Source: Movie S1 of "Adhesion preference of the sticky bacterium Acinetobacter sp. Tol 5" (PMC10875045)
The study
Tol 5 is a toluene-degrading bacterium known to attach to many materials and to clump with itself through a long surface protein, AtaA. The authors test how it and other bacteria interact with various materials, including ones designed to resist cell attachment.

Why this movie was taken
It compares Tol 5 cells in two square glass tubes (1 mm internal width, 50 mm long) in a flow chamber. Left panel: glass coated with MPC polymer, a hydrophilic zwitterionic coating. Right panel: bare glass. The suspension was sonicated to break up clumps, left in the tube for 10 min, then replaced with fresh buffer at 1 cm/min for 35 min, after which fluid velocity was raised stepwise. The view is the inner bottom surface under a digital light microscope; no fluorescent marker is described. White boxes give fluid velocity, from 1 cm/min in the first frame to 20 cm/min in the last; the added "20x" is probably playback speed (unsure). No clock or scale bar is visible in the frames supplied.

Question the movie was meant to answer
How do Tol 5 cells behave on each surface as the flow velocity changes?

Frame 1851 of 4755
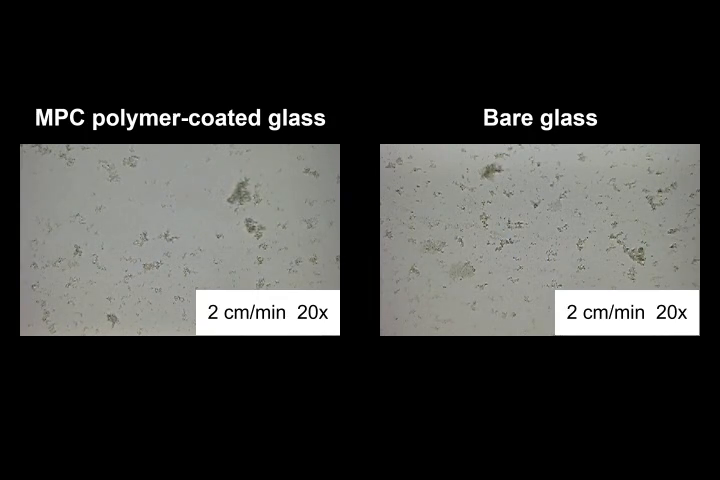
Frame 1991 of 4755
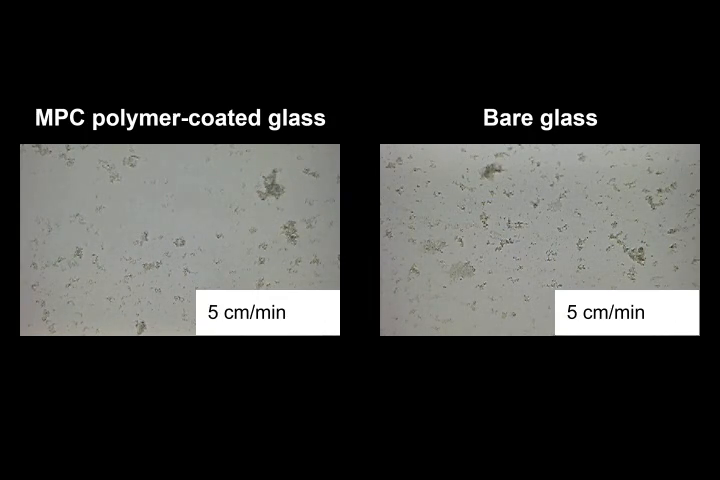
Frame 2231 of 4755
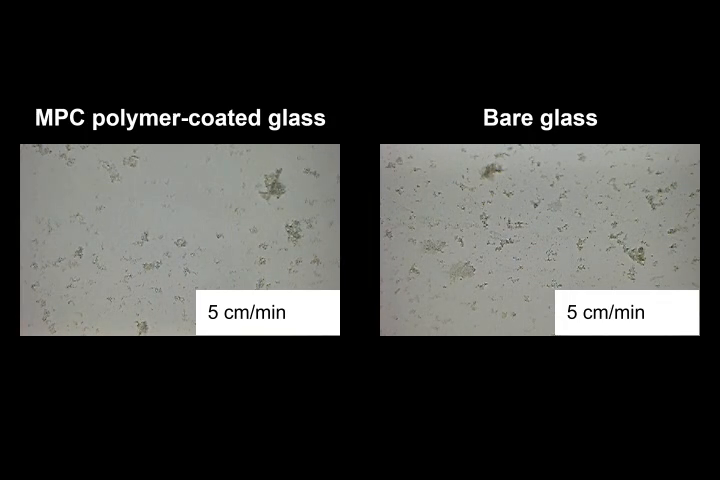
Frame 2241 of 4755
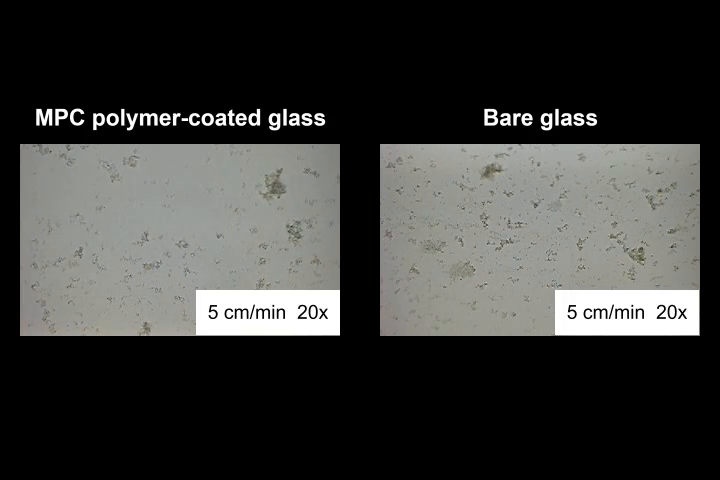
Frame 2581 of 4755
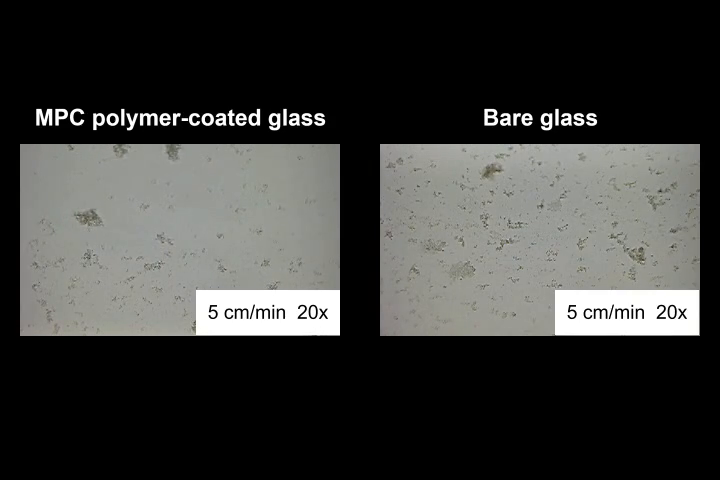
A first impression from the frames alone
Moving aggregates grow by picking up cells, so an anti-adhesive surface may promote larger clumps. Seen: the branched clump merges with another and they travel as one body (frames 1493–1901). Later aggregates meet clumps and leave with them, once trailing a stretched strand. Small groups vanish along some routes and persist beside them. Established: AtaA mediates both self-adhesion and material adhesion. Inference: where floor contacts fail before cell-to-cell bonds, rolling turns sticky cells into collectors. This snowballing would be suppressed on glass, where clumps stay anchored. Merging is well supported, but collection by the largest bodies could be pushing.

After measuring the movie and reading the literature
Rolling bacterial clumps pick up attached clumps
In one movie of a repellent-coated tube, loosened clumps of sticky bacteria met attached clumps in six followed events, and in the four that could be measured they carried off most or all of what they met; the authors already describe this as 'self-cleaning' of the surface.

Untested first: this movie has no ataA mutant, no labelled cells and no view of the tube's inlet or outlet. It therefore cannot show which molecule joins the clumps, or whether a coated tube releases larger clumps than it receives.

What can be seen is local. Tol 5 grips the MPC coating weakly; the paper's force measurements show this. When flow rises, some clumps slide or roll. I followed six meetings between a moving clump and an attached one. In four the gain could be measured, and in all four most or all of the encountered darkness travelled on with the mover. Two clumps of 31 and 26 units became one of 55-57. The large branched clump rose from 96 to 106 and from 104 to 116-119, each time as a group of about 11 disappeared. A fourth clump took most of a ragged chain, trailing a stretched strand and leaving a wisp. In the other two the attached group went as the mover passed, but a gain could not be measured. One gain I had first accepted there was only touching outlines and is withdrawn. The first reader's largest merger is also wrong: the two biggest bodies travel separately.

Touched groups were lost more often than untouched ones at 2 cm/min (7/11 versus 7/30) and 5 cm/min (8/8 versus 14/26), usually near contact. This weakens with other settings: at the lowest size cut the 2 cm/min difference is not significant, and at 10 cm/min there is none. Four of 11 touched groups stayed, many untouched groups left on their own, and small groups did not decline in total at 2 cm/min. Mean clump size did rise, from 27 to about 40, but late and through a few bodies. Bare glass lost no group, though nothing rolls there to test collection.

So loosened clumps do incorporate attached ones here, alongside ordinary detachment by shear. Bonding fits better than pushing because bodies turn together and one draws out a strand; that cell-to-cell bonds outlast floor contacts is inference, and AtaA as the glue rests on earlier work with anchored clumps on glass (PMC5974025).

It is not new. The source Discussion says rolling clumps 'seemed to incorporate and remove' adhered clumps through autoagglutination, giving 'self-cleaning', and cites this movie. Figure 5 and the supplement add no measurement of it. What is left is a few numbers and an untested corollary about exported clump size.

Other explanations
Pushing without bonding: fits some vanished small groups and cannot be excluded for events v and vi; against it are turning as one body, the strand and matched darkness in the other four. About 0.08 as main cause of the tracked events.
Independent detachment by shear: clearly contributes (7/30 and 14/26 untouched groups lost) and may explain everything at 10 cm/min, where contact makes no difference. Against it as main cause of the tracked events: timing at contact and matched gains. About 0.05.
Overlap or segmentation artefact: real for one apparent gain (event v), now withdrawn; excluded for i and iii, where bodies moved on together. About 0.02.
Very large dark bodies made by upstream collection versus older deposits or flocs: cannot tell, origin off screen.

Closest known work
PMC10875045 (source; opened): same event, mechanism and movie; differs only in giving no measurements and stressing cleaning rather than larger clumps. Left as new: numbers, and an untested export corollary.
PMC5974025 (Furuichi 2018, Tol 5 in laminar flow on glass; passages opened): clumps enlarge while flowing, settle, and grow by stacking on immobilised clumps through AtaA; differs in that the collector is anchored.
PMC8481357 (Flavobacterium moving microcolonies that merge; abstract only): self-propelled, not flow-driven.
Searches 13, 15 and 17 returned nothing closer by abstract.

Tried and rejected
The printed label was first returned as the largest object; later measures mask it. The rise of the merged body to 65-68 at 2113-2233, first read as growth, was withdrawn: the group was still in place. The idea that small groups were depleted across the field at 2 cm/min failed. The contact test at size cut 20 is not significant at 2 cm/min, and none is at 10 cm/min. The merger of the two largest bodies was rejected. Snowballing as the source of the very large dark bodies was not accepted. Field-mean size after 2237 is not a growth index, because grown clumps leave.

